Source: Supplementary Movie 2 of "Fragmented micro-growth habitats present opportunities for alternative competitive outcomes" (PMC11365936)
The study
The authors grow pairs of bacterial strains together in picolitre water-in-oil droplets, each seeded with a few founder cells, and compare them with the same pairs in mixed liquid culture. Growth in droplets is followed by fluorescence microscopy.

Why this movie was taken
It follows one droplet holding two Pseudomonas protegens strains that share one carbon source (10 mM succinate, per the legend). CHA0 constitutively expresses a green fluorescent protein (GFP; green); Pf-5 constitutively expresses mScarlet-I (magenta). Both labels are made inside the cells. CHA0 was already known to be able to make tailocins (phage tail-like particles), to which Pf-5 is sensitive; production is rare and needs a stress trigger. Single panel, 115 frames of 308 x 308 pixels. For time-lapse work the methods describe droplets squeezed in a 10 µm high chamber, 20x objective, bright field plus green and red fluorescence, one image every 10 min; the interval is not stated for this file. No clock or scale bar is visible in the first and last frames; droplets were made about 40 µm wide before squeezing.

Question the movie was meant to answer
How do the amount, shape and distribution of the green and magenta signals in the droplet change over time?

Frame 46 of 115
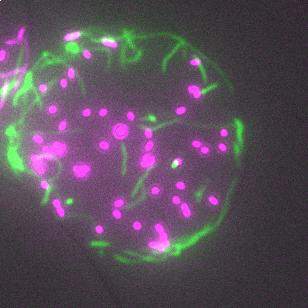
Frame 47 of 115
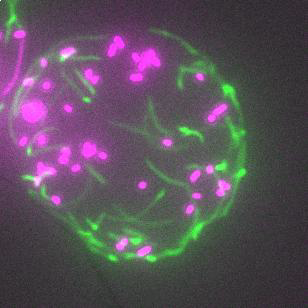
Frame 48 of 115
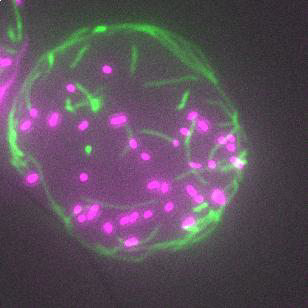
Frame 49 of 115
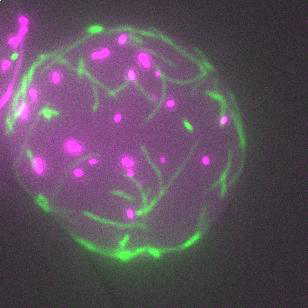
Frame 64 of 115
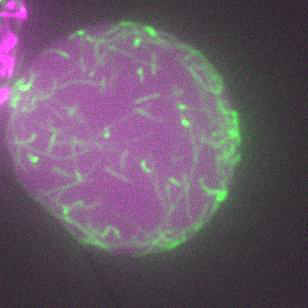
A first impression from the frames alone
Killed Pf-5 cells release their protein, nearly in synchrony and without survivors, which pore-type killing alone does not clearly predict. Seen: just over 20 Pf-5 bodies at frame 49 fall to one by frame 54 and none from frame 56, while mScarlet-I fills the droplet and plateaus. Known: tailocins puncture and depolarise cells but carry no genome and do not replicate; depolarisation need not make a large cytoplasmic protein escape. Inference: a second lytic step may follow, such as Pf-5's own wall-degrading enzymes, lytic enzymes spilled by the burst CHA0 cell, or a phage. A lag of several frames followed by rapid loss also resembles a phage latent period, though simultaneous early paralysis would then need near-synchronous adsorption.

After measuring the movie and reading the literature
Sensitive bacteria stop swimming, then burst
In one filmed droplet about 40 sensitive bacteria stopped swimming within roughly one frame and burst some five frames later, leaving none visible; the paper already reports the bursting and assumes that phage-tail particles cause it, but no test of the cause exists in the film.

What cannot be shown comes first. The movie has no tailocin-null or phage-null droplet and I identified no bursting CHA0 cell, so what kills Pf-5, and what makes it leak, is untested here.

What is seen is sound. In the one main droplet, 41 red peaks at frame 44 fall to 0 by frame 56: 41, 33, 40, 38, 35, 27, 12, 7, 3, 2, 1, 1, 0. Loss is slow to frame 48, then halves about every 1.1 frames. Red fills the space between cells with midpoint frame 48.4, plateaus by frame 60 and stops at the droplet edge. Three late peaks prove to be CHA0 pixels. Before this, streaked red objects drop from 0.24-0.55 (frames 36-43) to 0-0.09 for nine frames running, while CHA0 visibly still streaks. From arrest to half-loss is about five frames, about 50 min if the Methods interval holds.

Some results weaken a clean two-step story. Frame 35 also shows few streaks without arrest. Background already steps from 77 to 85 at frame 44, which may be glare or an early leak. A loose threshold leaves 7-16 unclassified red peaks in frames 52-57. Round, possibly swollen bodies appear in all of frames 45-49 but also in two earlier frames. The rupture spreads over about four frames, so it is less synchronous than the arrest.

Movie 1 shows no such event (0 of 1). The neighbouring droplet keeps its Pf-5 well past frame 56 but then leaves view. One full-lysis droplet in Fig. 5d looks alike in stills; one partial-lysis droplet keeps some Pf-5.

The reader's inference is partly supported: depolarisation alone does not predict protein release. But tailocins alone are reported to suffice for killing that ends in ghosts: phage-deleted CHA0 making only tailocin #1 killed 12.6 Pf-5 per producer, and a review describes accumulated hits leading to lysis. I put tailocin puncture followed by delayed rupture at about 70%. Phage is a real rival: CHA0 siphovirus lyses Pf-5, the only tested strain sensitive to both agents. Lasting arrest and lack of survivors speak against phage alone; co-release is not excluded. Pf-5-only droplets also give a few outliers, so even the role of CHA0 is inferred.

The authors already report, plot and film the disappearance and release. Nearest prior work is Vacheron 2021. What is left is an arrest-to-lysis interval from one droplet, not found in the passages I opened; supplementary figure pages were not viewed.

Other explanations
1. CHA0 siphovirus, co-released or alone (about 14%, mostly co-release). For: it lyses Pf-5, and Pf-5 was the only tested strain sensitive to both it and tailocin #1; the lag of about 5 frames could be a latent period; in a picolitre volume adsorption may be fast enough for synchrony (inference). Against: lasting arrest of swimming before lysis is not expected of a phage alone, a temperate phage should leave some lysogens, and already depolarised cells should not support a phage cycle (all inference). Extracts with phage and tailocins gave the same Pf-5 LPS-mutant pattern as tailocin #1 alone, which does not separate them. Not tested in the movie.
2. Pf-5's own prophage, tailocin or autolysis (about 7%). For: Pf-5-only droplets give roughly 0.3-0.4% high-background outliers against about 0.8-1.2% in mixes, read by eye from Fig. 5f, so a single event cannot be assigned to CHA0 with certainty. Against: all cells stop together.
3. Lytic enzymes from a burst CHA0 cell (about 4%). The cluster encodes holin, two endolysins and spanin, but an intact outer membrane normally blocks them and CHA0 is unharmed (inference).
4. Imaging artefact (about 2%). Steady outside background, sharp edge, CHA0 still in view.
5. Other stress on Pf-5 in this droplet (about 3%).

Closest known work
Nearest: PMC7815802 (Vacheron 2021, opened). Same strains; tailocin #1-only CHA0 kills Pf-5, which become ghosts; also CHA0 siphovirus lyses Pf-5. Differs: no swimming readout or arrest-to-lysis interval in the passages read; its movies were not seen and may show timing. Left as new: at most that interval, measured in one droplet.
PMC9213528 (opened): O-polysaccharide receptor of tailocin #1; no single-cell lysis timing found.
PMC12694933 (opened): immediate depolarisation and death by R-pyocins; no delayed protein release in the passages read.
PMC10598620 (opened): accumulated hits lead to target lysis.
PMC12904277 (opened): Dickeya tailocin against Pseudomonas; nothing comparable in the passages returned.
PMC11365936 (source, opened): reports the event itself.

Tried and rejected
Duplicate or spliced frames: none. Brightness scaling: outside background steady. Survivors after 56: three late peaks have G>R. Balancing cell signal against pool: rejected, bodies saturate. Finding the CHA0 cell that burst: none identified by eye in green frames 40-48; the ring at frame 45 is best read as a swimming loop; the green floor rises only after frame 57 and is confounded by CHA0 crowding. Round bodies as spheroplasts: left as suggestive, because frames 29 and 36 also score and focus is unknown. A single low streak frame as proof of arrest: rejected because of frame 35. Not done: tracking single cells, measuring CHA0 streak fraction.

